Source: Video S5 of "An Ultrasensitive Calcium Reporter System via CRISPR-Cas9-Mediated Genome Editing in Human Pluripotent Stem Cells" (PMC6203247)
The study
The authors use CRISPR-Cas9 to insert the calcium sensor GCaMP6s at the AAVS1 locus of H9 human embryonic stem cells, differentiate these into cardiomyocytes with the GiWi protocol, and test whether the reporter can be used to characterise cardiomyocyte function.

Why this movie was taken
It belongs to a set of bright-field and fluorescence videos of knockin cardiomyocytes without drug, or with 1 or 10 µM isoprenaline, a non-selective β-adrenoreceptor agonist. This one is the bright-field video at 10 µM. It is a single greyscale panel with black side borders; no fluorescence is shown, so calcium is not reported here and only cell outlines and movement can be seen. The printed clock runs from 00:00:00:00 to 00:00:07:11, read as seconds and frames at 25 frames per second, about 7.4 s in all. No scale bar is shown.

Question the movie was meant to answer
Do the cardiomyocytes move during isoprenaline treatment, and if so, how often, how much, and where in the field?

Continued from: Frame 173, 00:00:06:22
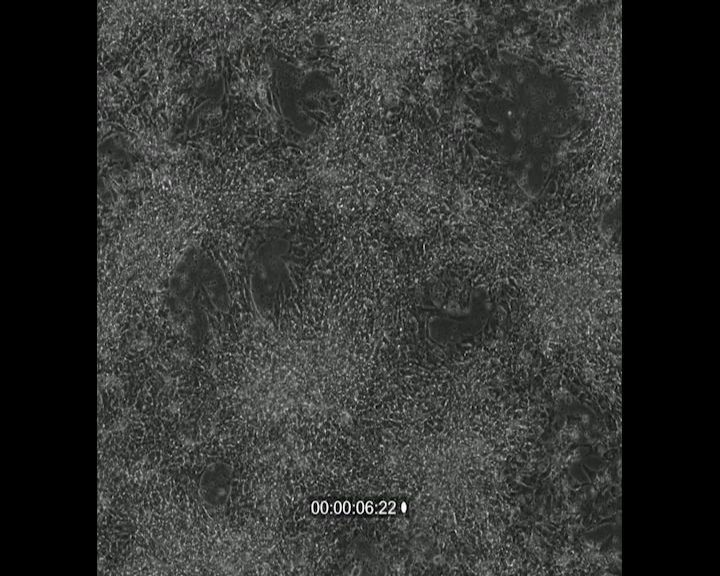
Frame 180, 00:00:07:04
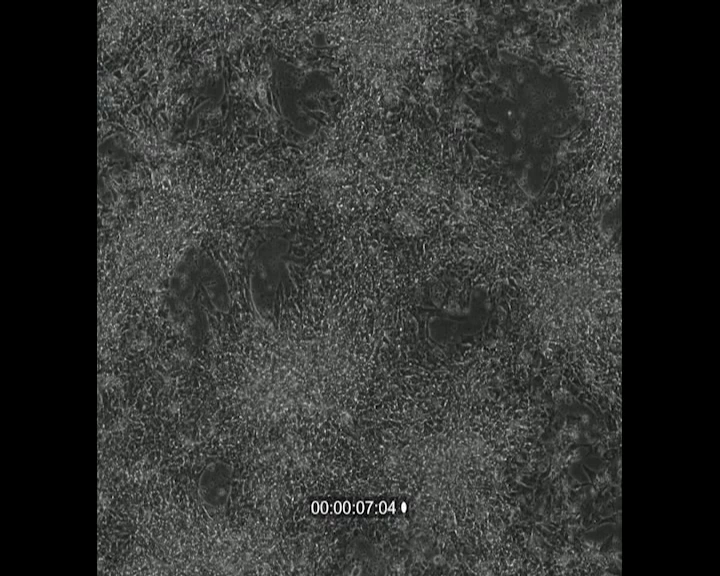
The cardiomyocyte sheet finishes relaxing from its fourth beat and returns to rest. The shortening pattern has gone by 06:24, some regions briefly lie past their resting positions as in earlier beats, and by about 07:03 the dense layer has settled. The L-shaped patch and the bright rounded cell in the lobed patch beyond it show almost no part in this.

The mixed cell population may explain why such different regions share one beat. In other cultures, non-muscle cells and their matrix resist shortening and act as a passive, springy load, and they can draw current from cardiomyocytes through gap junctions. The smooth patches and their bordering strands could play that part here, being pulled by the muscle around them rather than contracting. Cell identity is not labelled, so this remains a guess. The coupling is evidently sufficient for the whole dense layer to follow each beat.

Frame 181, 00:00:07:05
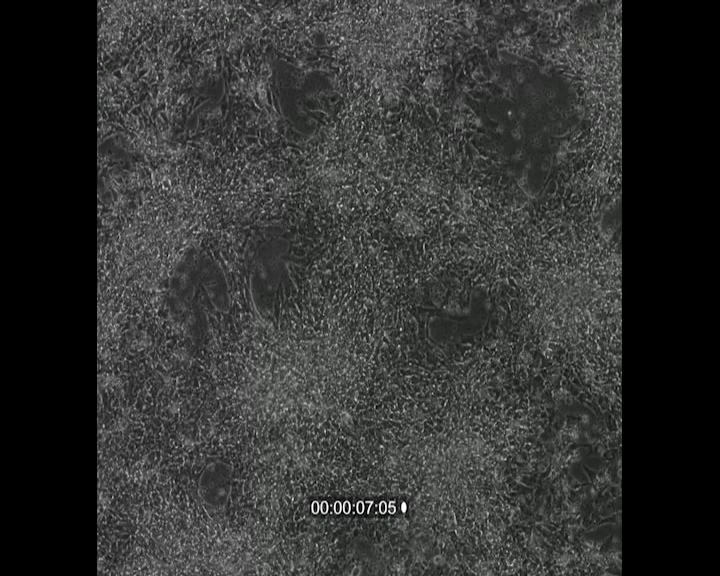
The cardiomyocyte sheet is at rest over this single 40 ms frame. The L-shaped patch, the bright granule and curved strand near it, and the bright cluster in the dense layer above the clock keep their positions. Shade changes in part of the layer without any displacement, as encoding would produce.

The fourth beat has just finished relaxing, so this is early diastole. In other cardiomyocytes, sodium and calcium channels are recovering from inactivation at this stage, SERCA and sodium-calcium exchange are bringing calcium down to its resting level, and the pacing cells have only begun to depolarise. After each previous beat the sheet stayed still for more than a second, so no contraction is expected this soon; an early one would have suggested triggered activity. The frame is consistent with the regular rhythm but does not extend it.

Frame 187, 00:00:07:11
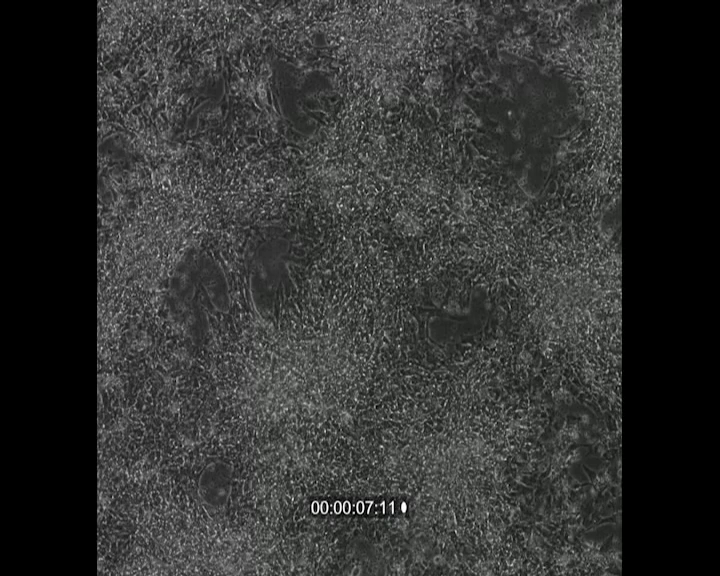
The cardiomyocyte sheet ends the recording at rest, in the pause after its fourth beat. The L-shaped patch, the curved strand and the dense layer above the clock hold their relaxed positions over this last 0.24 s. With intervals of about 2.0 s, a fifth contraction would not be due until roughly a second after the movie stops, so the stillness fits the rhythm.

Over 7.4 s, then, the sheet contracts four times, at about 30 beats per minute. Each contraction is small, lasts about 0.4 to 0.5 s at half its height, and engages most of the dense layer in the same pattern, with smooth patches nearly still. The movie therefore shows spontaneous, coordinated beating in 10 µM isoprenaline. In responsive cells, β-receptors, cAMP and PKA would speed the pacing cells and calcium re-uptake, but those steps are not seen here. Whether the drug raised this rate depends on the same sheet recorded without it, and calcium transients timed against the shortening would show whether each beat is matched by normal release and removal.

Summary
Cardiomyocytes beat when an action potential opens L-type calcium channels, the sarcoplasmic reticulum releases more calcium, and calcium-bound troponin lets myosin pull on actin. SERCA then removes calcium and the cells relax. Gap junctions spread the beat. In responsive cardiomyocytes, isoprenaline raises cAMP and PKA activity, speeding pacemaking and calcium re-uptake.

Here the human stem cell-derived sheet contracts four times, with upstrokes complete at about 00:07, 02:06, 04:10 and 06:09. Each beat rises within about 0.1 s, holds, and relaxes, lasting about 0.4 to 0.5 s at half-height. The same regions move in the same directions every time. Between beats the sheet returns to its resting positions and stays still for more than a second. No extra twitches, contracture or tearing is seen. Calcium and cAMP are not reported.

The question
Yes, the cardiomyocytes move. They beat regularly, about every 2.0 s (near 30 per minute). The movement is small: up to about 0.4% of the field's width, and much less on average. It involves most of the dense layer, strongest above the strand-bordered patches, beyond the largest patch, and between the L-shaped patch and the clock; the smooth patches hardly move.

The study's companion bright-field recordings show the same field, recognisable by its landmarks. If the file order gives the dose, the rate is about 17 per minute without drug (one interval), 26 at 1 µM and 30 at 10 µM, and the fluorescence recordings agree closely (about 16, 26 and 29). Average displacement is about a quarter larger with either dose than without. This supports a faster rate, and probably slightly stronger shortening, with isoprenaline. In other stem cell-derived sheets isoprenaline also raises the spontaneous rate [PMC9299844]. It is one culture with few beats, and time in culture was not controlled.

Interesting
First, about a third of the moving regions swing past their resting positions as the sheet relaxes, in similar places after each beat. Cells that let go early are probably stretched by neighbours still holding tension, as in the multiphasic contractions described on rigid surfaces [PMC9299844]. Confidence is moderate; culture on a soft gel should reduce it.

Second, the layer beside the small round patch near the clock tends to move first, and the dense layer below the strand-bordered patches late. This may reflect where excitation enters, or differences in force and adhesion. Confidence is low, because the recording refreshes only every two or three frames; fast voltage imaging would decide.

Third, the largest smooth patch contains nucleus-like bodies but neither moves nor, in the companion calcium recording, brightens much with each beat. It is probably covered by thin, non-contracting cells. Confidence is moderate; staining for cardiac troponin T, vimentin and nuclei would test it.

